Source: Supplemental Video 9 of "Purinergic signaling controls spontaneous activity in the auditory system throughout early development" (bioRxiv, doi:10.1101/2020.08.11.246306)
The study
The authors examine spontaneous activity in the mouse auditory system before hearing begins, in isolated cochleae and in the brains of awake pups, and test which signals shape it.

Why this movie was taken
Before hearing onset, cholinergic efferent fibres inhibit inner hair cells through receptors containing the α9 nicotinic subunit. Unanesthetized, head-fixed P7 pups were filmed through a cranial window by wide-field epifluorescence. Neurons express the calcium sensor GCaMP6s (Snap25-T2A-GCaMP6s). Three stacked panels: top, α9 KO (Chrnα9 –/–, receptor lost); middle, control; bottom, α9 GOF (Chrnα9 L9'T/L9'T, prolonged efferent currents). Ovals in the first frame mark the left and right inferior colliculus (IC). Fluorescence is shown in false colour, apparently blue for low through green to yellow for high; no colour key is given. Images were acquired at 10 Hz; the last frame is marked 60 s, and the movie's frame interval is not stated. No scale bar.

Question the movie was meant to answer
What does activity in the left and right IC look like in each genotype, and does it differ between them?

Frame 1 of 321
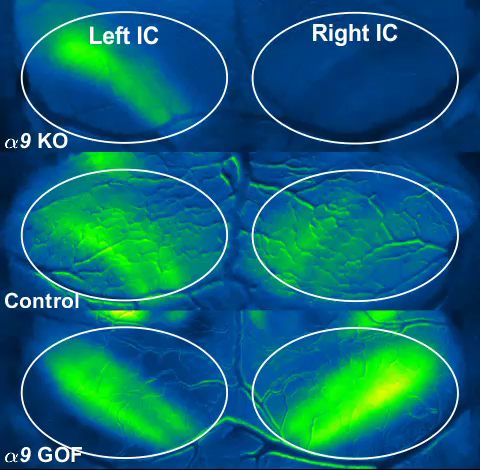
Before the ear canal opens, the auditory system generates its own input. From other work, cochlear supporting cells release ATP, neighbouring inner hair cells depolarise and release glutamate, and spiral ganglion neurons fire bursts that travel through the brainstem, largely crossing, to the inferior colliculus (IC). Because hair cells from one stretch of cochlea fire together, each burst should recruit a band of IC neurons tuned to similar future frequencies. Efferent acetylcholine opens calcium-permeable α9-containing receptors on the hair cells, and the calcium activates SK2 potassium channels that hyperpolarise them. The movie tests how losing or prolonging this brake shapes IC bursts.

GCaMP6s already reports activity in all three pups. In the KO, neurons in an oblique band across the left IC are active while the right IC is near silent, as expected if one cochlea, probably the right, drove the event. In the GOF, both ICs have mirror-image bands, the right stronger, so the two sides are active together. Control signal is weaker and more diffuse on both sides, with a faint left band; sharp relief along its vessels suggests brain movement contributes. One frame per animal cannot yet show a genotype difference.

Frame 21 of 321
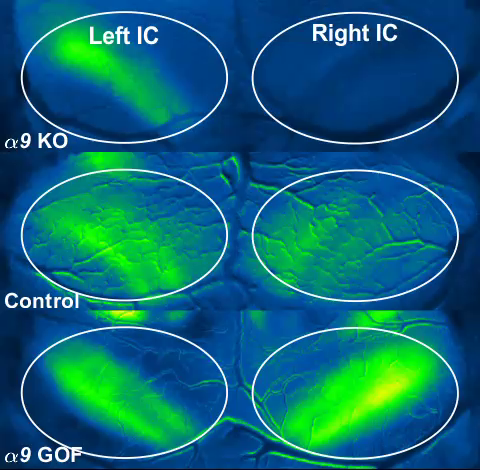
None of the six colliculi visibly changes activity over this interval. The active band in the KO left IC, its near-silent right IC, the diffuse control signal and the paired GOF bands all keep the same shape and brightness.

This is unlikely to be sustained firing. In other work, prehearing bursts rise and fade within seconds, and independent pups would not hold their calcium levels in step. Even the vessel relief in the control, which I put down to movement, is fixed, whereas an awake pup's brain shifts with breathing and limb twitches. The opening is therefore probably a held image that introduces the marked ICs, so its duration says nothing about how long a burst lasts or how fast efferent inhibition ends it.

One caution on the earlier note: if this still is a composite rather than a single moment, the paired GOF bands would not prove that both sides fired together.

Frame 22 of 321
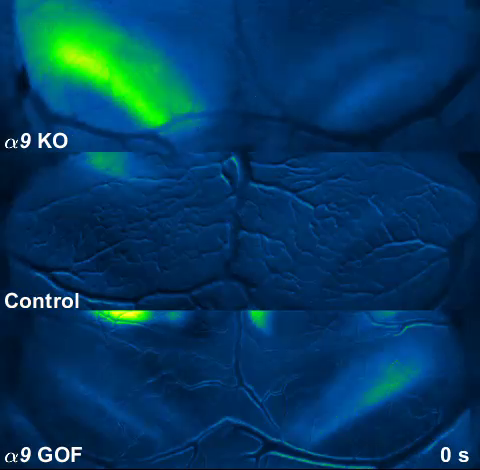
The running recording begins here: a 0 s clock appears, the ovals vanish and all three pups change at once. This supports the held-still reading, so the drop in control and GOF signal is a cut, not bursts ending.

At 0 s the KO left IC is in a strong event, with GCaMP6s brightest in an oblique band and a broad shoulder toward the midline, so many neurons beyond the band's core are active. The KO right IC has faint mirror-image bands, perhaps the weaker same-side projection from the same cochlea or the residue of an earlier event. Control ICs are quiet. In the GOF, a weak band marks the right IC, with only a trace on the left, either starting or fading.

Tissue just rostral to the IC is active in control and GOF pups, probably superior colliculus driven by retinal waves, which would not depend on cochlear α9. The control's vessel relief persists without IC activity, confirming it is not neuronal signal.

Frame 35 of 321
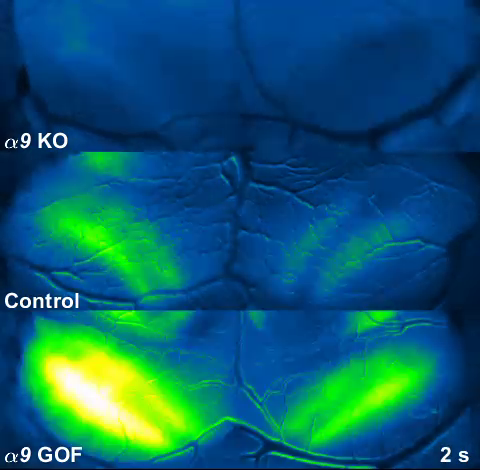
In the GOF pup, prolonged efferent inhibition does not silence the pathway. The weak band at 0 s was an event starting: the right IC leads, dips and rises again while the left climbs steadily, then left IC GCaMP6s surges to the top of the scale within a few tenths of a second. The right brightens less. This change of dominant side suggests overlapping bursts from the two cochleae, first left, then right. Scattered light probably widens the saturated band.

Control ICs, silent at 0 s, fire a bilateral event from about 1 s. The left band is stronger and is already dimming. The right forms two parallel bands, probably neurons with matching cochlear input in different IC subdivisions.

In the KO, the left band decays over about 2 s, lasting longest at its lateral end. The faint right bands fade with it, favouring shared drive from one cochlea. GCaMP6s decay prolongs this tail, so it is not firing duration.

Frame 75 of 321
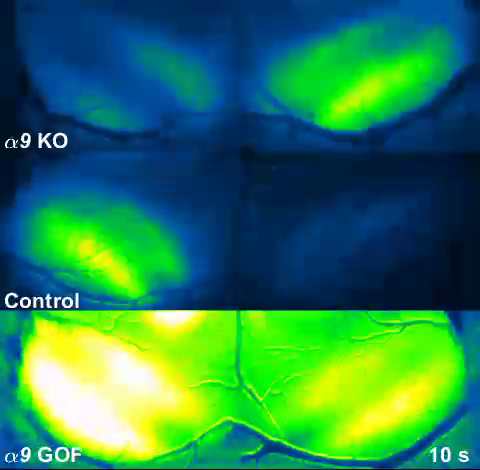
The two colliculi are acting as partly independent readers of the two ears. In the GOF pup the right band collapses by 4 s while the left stays strong, supporting separate cochlear bursts. From 5 s both ICs brighten again. The left sits at the top of the scale from 6 s to beyond 10 s, with renewed drive near 10 s, whereas the right holds there only from about 7 to 9 s; each resolves into paired bands. GCaMP6s signal also climbs over about 2 s between the ICs, in rostral tissue and at the window's edge, and stays raised, so movement, blood-volume change or scattered light probably inflates these amplitudes.

KO neurons fire repeatedly without the receptor: a weak left event at about 5 s, matched medial bands on both sides at 8 s, then a left-biased event at 9 s. By 10 s the right IC dominates strongly, probably driven by the left cochlea. The changing band positions suggest different cochlear regions.

Control ICs fall silent from about 5 to 8 s while rostral tissue stays weakly active, consistent with a non-cochlear source there. A faint right band precedes a strong left event at 10 s.

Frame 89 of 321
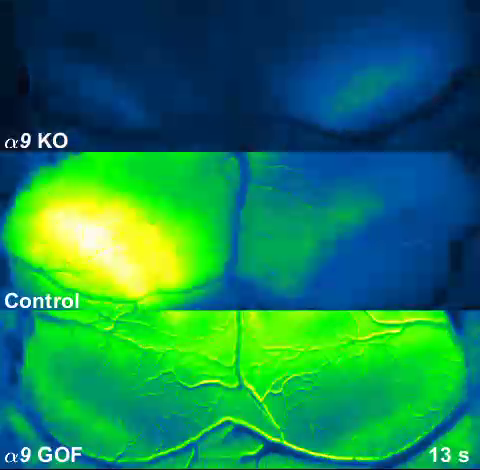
The control left IC is driven again and again before its first burst has cleared. GCaMP6s dims after 10 s, partly recovers and spreads medially near 12 s, dips, then climbs within about a second to the top of the scale at 13 s, broadening beyond the original oblique band. More IC neurons are probably recruited, though scattered light widens the patch. A weaker medial patch rises with it on the right, consistent with minor same-side input from the right cochlea.

In the GOF pup, the left IC is already fading when the right peaks near 11 s, again suggesting separate cochlear bursts. By 13 s both band regions are dimmer than surrounding tissue. The glow outside the ICs and the bright vessel relief persist, so much of the raised signal is not auditory bursting; blood absorption may deepen the dark regions.

The KO right event peaks near 11 s, with a medial left partner and a rise in surrounding tissue too. Its decline only pauses near 12 s, which could be a small added burst. Prolonged activity is therefore not unique to one genotype.

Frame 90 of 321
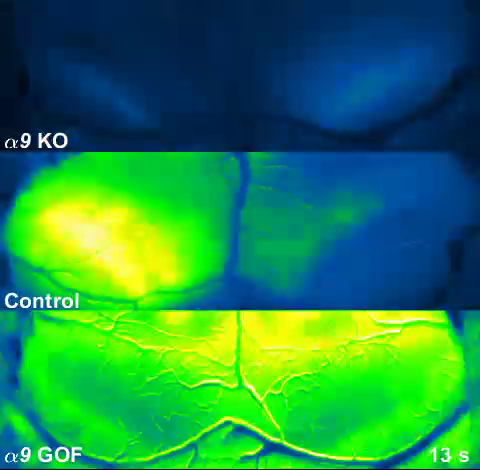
The GOF pup's midbrain brightens broadly, without the banded pattern of a cochlear burst. In one frame, about 0.2 s, signal rises most in the tissue rostral to the ICs, especially on the right, and also across both ICs and beyond the window edge. The IC band regions brighten less than their surroundings. A blood-volume change would normally be slower, and the vessel relief hardly changes across the step, so a sideways shift of the brain does not explain it either. Fast activity in many neurons, or movement in depth, is more likely. It should not be counted as a GOF auditory event.

The control left IC has just passed its peak: the saturated core shrinks slightly while its weaker right partner holds, so drive is probably waning and GCaMP6s is beginning to decay.

KO right IC neurons continue to quieten. A thin left band becomes slightly clearer as the right fades, which may be a small burst from the other cochlea, but one frame cannot separate that from flicker.

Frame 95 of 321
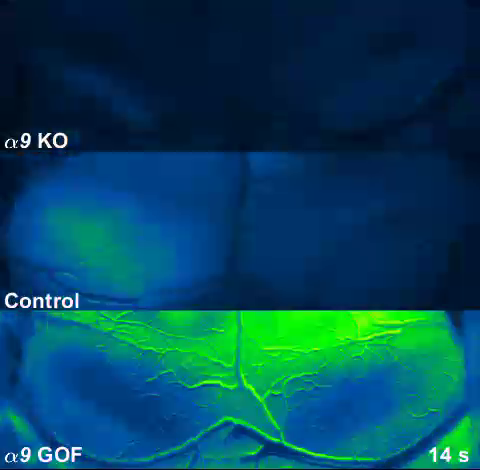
The control burst has ended. The left IC dims smoothly from near the top of the scale to a faint oblique core in about 1 s, and its weak right partner fades with it, supporting shared drive from the right cochlea. This is close to how fast GCaMP6s itself decays, so firing probably stopped abruptly; the partial recovery near 12 s must then have included new firing.

In the KO, right IC neurons fall nearly silent while the thin left band persists and outlasts them. That makes flicker unlikely and favours a small separate burst, probably from the right cochlea.

In the GOF, signal falls steadily everywhere, least in the rostral tissue, leaving both IC band regions darkest. The vessel relief keeps its pattern as the glow fades, as it did when the glow rose, so a sideways brain shift again explains little. Fast, widespread neuronal activity followed by indicator decay, or movement in depth, fits better. The matching dark bands could reflect blood absorption after the earlier bursts, and do not demonstrate inhibition of IC neurons.

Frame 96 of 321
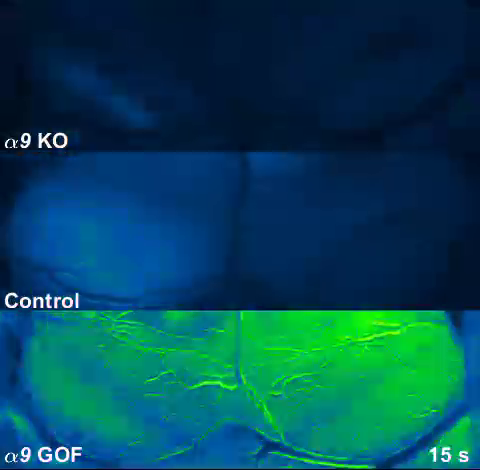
In the GOF pup, neurons in both ICs probably begin a new burst. Within one frame, about 0.2 s, GCaMP6s fills the two dark band regions while rostral tissue dims, so this is not another overall brightening. On the left, the rise forms an oblique lateral band; on the right it is stronger but more diffuse. Near-simultaneous onset could mean bursts in both cochleae or shared central drive. The vessel relief also shifts, fading along the left caudal margin, so movement contributes and the size of the rise is unreliable. My blood-absorption explanation for the dark bands is now weaker, since blood would clear more slowly, though new calcium signal could mask it.

In the KO, the thin left band brightens while the right IC stays near silent, strengthening the case for a small, separate burst from the right cochlea.

Control left IC neurons show no new drive: the oblique core keeps fading into a diffuse remnant, as expected for GCaMP6s decay.

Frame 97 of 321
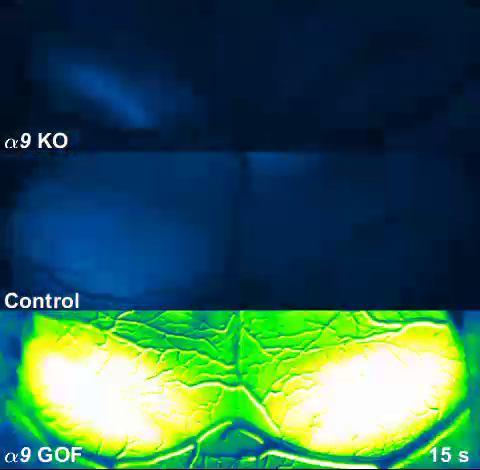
In the GOF pup, neurons across both ICs probably fire strongly together, continuing the rise seen in the last frame. In about 0.2 s, GCaMP6s passes the top of the scale on both sides as broad, mirror-image oblique patches, while rostral and midline tissue rises far less. The brain also moves: within the same frame the earlier vessel relief is replaced by a new pattern, with dark and bright edges side by side. Such a shift should leave edges rather than solid paired patches confined to the ICs, so a neuronal burst is likely, but its size cannot be trusted. Coincident independent cochlear bursts are possible; the tight timing with the movement makes shared drive, perhaps linked to a twitch, a serious alternative. Saturation hides the peak and any narrower bands within.

In the KO, left IC neurons are still being driven: their oblique band brightens again, with the right near silent, consistent with right-cochlear input.

The control left IC keeps fading, without new drive.

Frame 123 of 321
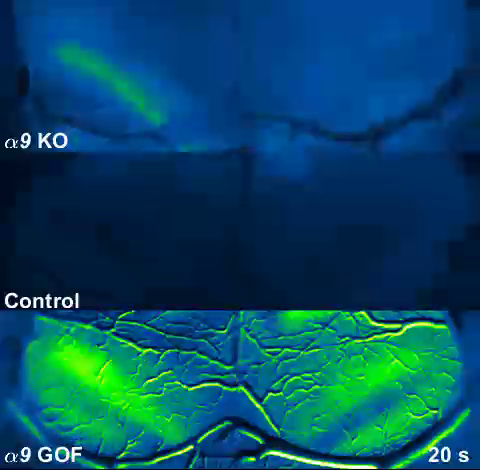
Separate cochlear bursts now dominate all three pups. In the GOF pup, the joint 15 s burst ends unevenly: left IC neurons quieten first, and by about 17 s a right caudolateral band brightens alone. The displaced vessel relief outlasts this fading, so the new brain position alone was not holding the IC signal up, which supports real firing at 15 s. A narrow left band follows, strongest near 19 s with a weaker mirror partner, as expected from a right-cochlear burst with some same-side input. Both are fading by 20 s. Shared drive may have started the 15 s event, but it does not govern what follows.

Control left IC neurons form two parallel bands, the lateral leading slightly at 16 s, then fading together by 18 s. That supports one cochlear source reaching two IC subdivisions. The rostral patch outlasts them, consistent with a separate source.

KO activity shifts from left (16 s) to right (17 s), then left again. At 19 s its whole field also brightens, beyond the ICs and with vessels in shadow, so widespread non-IC signal, or movement, is not unique to the GOF pup.

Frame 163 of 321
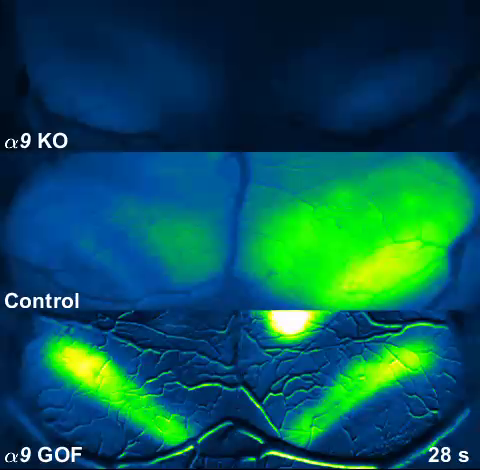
Cochlear bursts continue in all three pups, and the control shows that one ear can recruit most of an IC. After a left burst near 22 s and nearly matched narrow bands on both sides at 24 s, a right band returns at 27 s. By 28 s GCaMP6s fills the right IC, brightest caudolateral to that band, with a weaker medial left patch. A burst spreading along much of the left cochlea, or several overlapping bursts, would explain this bias; scattered light and some movement probably broaden it.

GOF neurons fire in caudolateral bands, left-biased at 21 s and right-biased from 23 to 25 s, then fall quiet. At 27 s narrow bands start together on both sides and reach similar strength, possibly shared drive, though the control's 24 s pair shows balance is not unique to GOF. The right rostral patch shifts toward the midline and strengthens while the ICs quieten, supporting a separate, travelling source.

In the KO, activity moves from left to right at 21 s, then only weak events follow. Its field-wide glow has gone by 23 s.

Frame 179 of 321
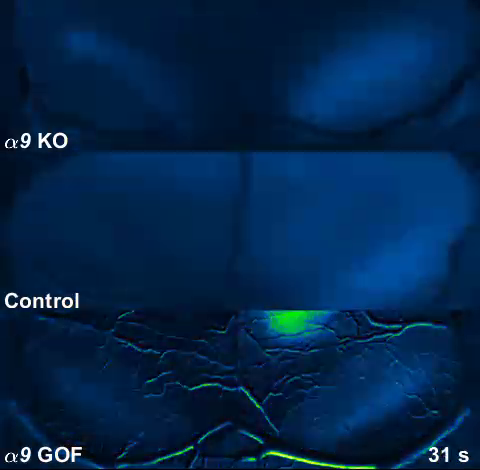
GOF neurons on both sides are driven twice in step before falling quiet. The narrow paired bands level off by 28 s, then GCaMP6s steps up again on both sides at once and nears or passes the top of the scale by 29 s. Two joint steps in a row make shared timing more likely. The left then fades while activity on the right spreads caudolaterally, peaking there between 29 and 30 s, which suggests the left cochlea added input from a neighbouring region. The right rostral patch dims too, yet outlasts both ICs.

KO left IC neurons fire in two separated bands at 29 s, mirrored faintly on the right, consistent with one right-cochlear source reaching two IC subdivisions. As these fade, a weak right band grows and is still rising at 31 s, probably a small left-cochlear burst, so the KO pup is not yet quiet.

In the control, the broad right event and its medial left partner fade first. The right caudolateral core pauses in its decay between 30 and 31 s, so some firing probably continued there. A faint left band, also brief, may be a separate burst.

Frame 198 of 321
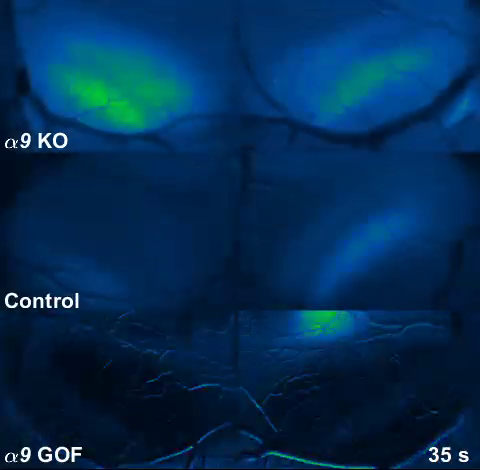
KO left IC neurons, without α9 receptors, build a strong event over about 3 s rather than in one jump. As the small right burst peaks near 32 s and fades, GCaMP6s rises on the left as a narrow oblique band, then broadens medially by 35 s. Probably more of the right cochlea is recruited, or successive bursts sum through slow GCaMP6s decay. The right IC stays dim until after 34 s, then a narrow band appears within about half a second. This late onset suggests a separate left-cochlear burst, although simultaneous field-wide brightening inflates both sides.

In the control, the caudolateral core fades, and a narrower band beside it brightens weakly near 34 s, dips and strengthens at 35 s, suggesting repeated firing from one cochlear region.

GOF right IC neurons fire briefly at 32 s, then both ICs become quiet. Meanwhile the right rostral patch dims by 33 s and a new patch lights up just lateral to it, peaking near 34 s before dimming. This could be a retinal wave crossing superior colliculus or two neighbouring activations in turn; either way it is independent of the ICs.

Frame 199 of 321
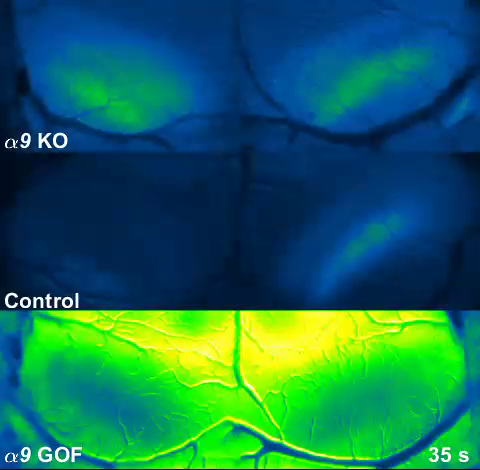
A widespread, mostly non-auditory event sweeps the GOF pup's midbrain. In one frame, about 0.2 s, signal rises from near baseline to near the top of the scale in rostral and midline tissue, while the IC band regions brighten least, though still clearly. The onset is too fast for blood-volume change. The brain shifts in the same frame: the relief left from the 15 s movement is replaced by the pattern seen during the 13 s glow. A twitch or arousal that moves the brain, perhaps with widespread neuronal firing, is therefore likely, and this should not be counted as a GOF cochlear burst. Because both ICs were quiet beforehand, their dark shapes probably mean they contribute less than their surroundings, rather than blood absorption after strong bursts as I suggested earlier.

In the KO, left IC neurons stop building while the right band keeps strengthening. Field-wide brightening would lift both, so this supports a separate left-cochlear burst.

Control right IC neurons are driven harder along the same narrow band, without a left partner, consistent with renewed left-cochlear firing.

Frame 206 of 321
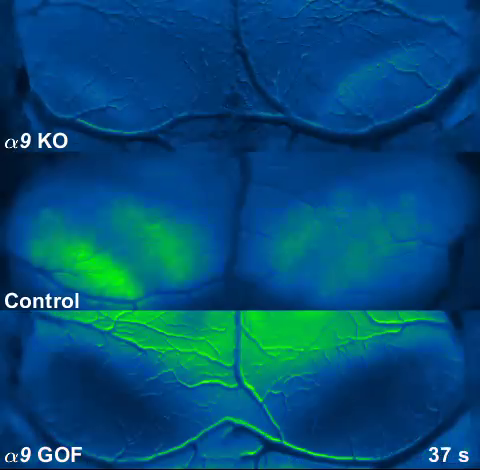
Control IC neurons start a strong bilateral event. The narrow right band first dims to a faint trace by 36 s. A faint lateral left band then appears, and within about 0.4 s GCaMP6s forms two left bands, the lateral leading as at 16 s, consistent with one right-cochlear source reaching two IC subdivisions. The right IC relights within about 0.2 s of the left's appearance, then broadens beyond its old band, with a medial patch mirroring the left. Same-side input could supply that patch, but the wide recruitment suggests added left-cochlear firing or shared drive. The whole field also brightens, so scattered light or movement may inflate it.

KO left IC neurons quieten first. The right peaks near 36 s and outlasts them, supporting separate cochlear bursts. Vessel relief sharpens as both fade, so the brain probably shifted.

In the GOF, the widespread signal peaks one frame later, then decays over about a second, slowest rostrally. The ICs return to dark without bands, strengthening the non-auditory reading.

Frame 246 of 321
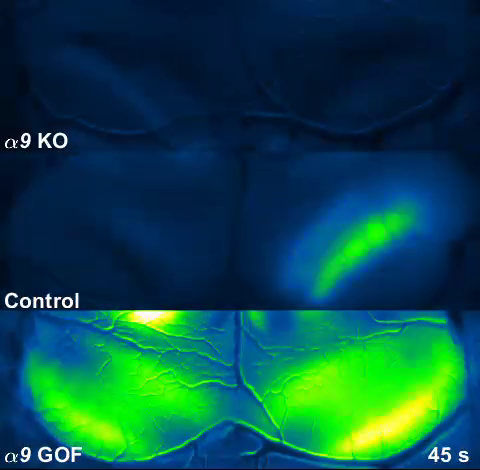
GOF cochlear drive returns as a long, compound event. After the widespread signal clears, both ICs form medial and caudolateral bands by 41 s. At 42 s these dim and a right band, with a weaker left partner, appears in the dark gap between them, so neurons there can respond. That fits mirror-image frequency maps meeting mid-IC, with a different cochlear region now firing. Both ICs then reignite, left-biased from 43 to 44 s and right-biased with a saturated caudolateral band at 45 s. Repeated bursts from both cochleae, with possible shared timing, explain this better than one long burst; scattered light broadens them. The left rostral patch keeps strengthening even as the IC bands dim, again suggesting a separate source, probably retinal.

Control IC activity is left-biased at 38 s, but by 39 s a right caudolateral band brightens and outlasts it, favouring the added left-cochlear burst I proposed. After near silence, a right-only narrow band at 45 s suggests the left cochlea again.

KO neurons fire in a sharp right band at 38 s. The same right band fires again at 40 s, and a broader left event rises just after it, before both fall nearly silent; the offset favours two cochlear bursts.

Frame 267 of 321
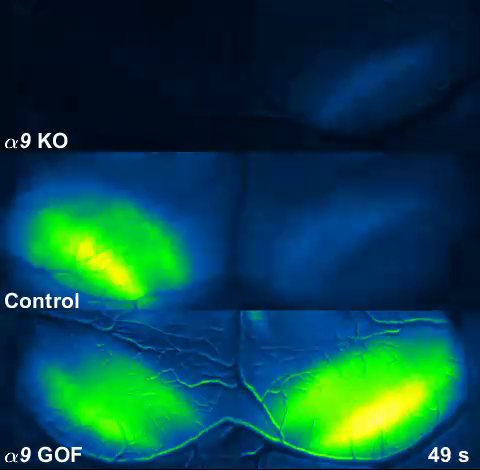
Cochlear drive to the GOF right IC is sustained rather than merely slow to clear. Its caudolateral core stays near or above the top of the scale from 45 to 49 s, whereas the control's narrow right band largely fades within about a second. Indicator decay alone therefore cannot explain the GOF signal; repeated left-cochlear bursts probably do. GOF left IC neurons rekindle a band medial to the earlier one at 46 s, suggesting a neighbouring cochlear region, then quieten. Both ICs strengthen again by 49 s, possibly through shared drive, while the left rostral patch fades away, further supporting its separate source.

Control ICs are nearly silent at 48 s, then left neurons surge within about 0.8 s. A saturated lateral core and a medial band merge, with a faint right partner, consistent with a strong right-cochlear burst reaching two IC subdivisions.

In the KO, a weak left event ends by 46 s amid movement-sharpened vessels; a right band emerges at 47 s and grows slightly, probably a small left-cochlear burst.

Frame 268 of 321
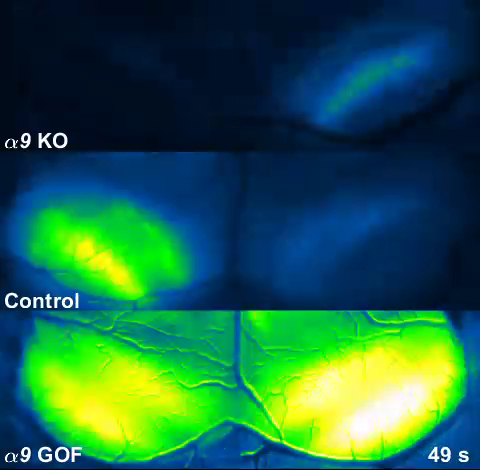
GOF neurons in both ICs are driven together, with a widespread glow on top. In one frame, about 0.2 s, GCaMP6s jumps in both ICs and the right caudolateral core saturates further; rostral and midline tissue rises too, but less. The sharp vessel relief was already present and barely shifts, so a new sideways movement explains the step poorly. Unlike at 13 and 35 s, the ICs rise more than their surroundings, so a joint burst probably coincides with another of this pup's field-wide rises, perhaps at a twitch or arousal. The added signal makes these IC amplitudes unreliable.

In the KO, right IC neurons abruptly fire harder along the same narrow oblique band, with a faint mirror band on the left. The left-cochlear burst I called small is therefore strengthening, with weak same-side input, and the near-dark surroundings exclude field-wide brightening.

Control left IC activity holds almost unchanged, probably at its peak after the rapid surge.

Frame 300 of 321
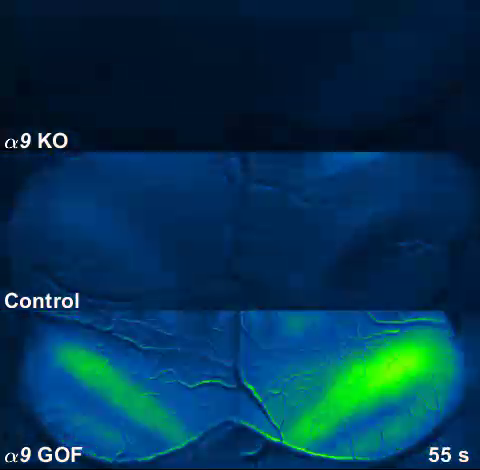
Cochlear drive separates from the widespread GOF signal. Left IC neurons climb on to saturation by 50 s while the right has stopped rising; the right then fades faster, so a right-cochlear burst probably added to the left. By 53 s each IC has two bands, and by 54 s the medial pair dominates as narrow, mirror-image saturated stripes, suggesting cochlear regions of matching frequency on both sides, possibly with shared timing. The surrounding glow lasts about 5 s before collapsing by 55 s, so a single brief twitch is too simple an explanation; sustained arousal, displacement or blood changes may add to it.

In the KO, the right event peaks near 50 s, then a left band grows from 51 s. As it peaks near 52 s the right rises again, giving mirror-image bands of similar strength, so paired activity also occurs without the receptor. Both fade by 54 s. Field-wide brightening inflates the later part.

In the control, a narrow right band strengthens as the left fades at 50 s, probably a separate left-cochlear burst. Left neurons fire again from 52 s, strongest from 53 to 54 s. At 54 s its whole field brightens and vessel relief sharpens, so this too is not unique to GOF; it is almost quiet by 55 s.

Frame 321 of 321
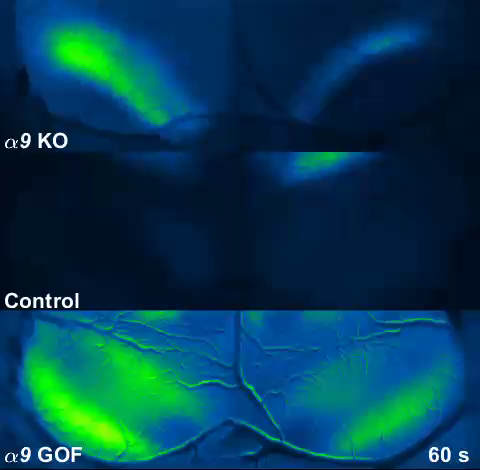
Without α9 receptors, KO drive still alternates between the ears. A narrow right band with a faint left partner appears at 57 s, then fades as the left IC surges to near the top of the scale by late 58 s. As the left declines at 60 s, the right band re-forms, probably a new left-cochlear burst.

In the GOF, the narrow stripes give way by 57 s to flanking band pairs, lasting longer on the right. This suggests drive moved to another cochlear region in a mirror-image map. The left flanking pair re-forms and dominates by 60 s.

The control's left cochlea probably recruits most of the right IC at 57 s. A narrow band remains at 59 s, then silence, while rostral tissue stays active.

Across the minute, left and right ICs vary together most closely in the GOF pup (correlation about 0.84, against 0.47 in the KO and 0.39 in the control). Field-wide signal and saturation supply part of this. The control is at least as one-sided as the KO, so this movie shows no loss of coupling in the KO. Other work on many pups does find it (PMC8079389).

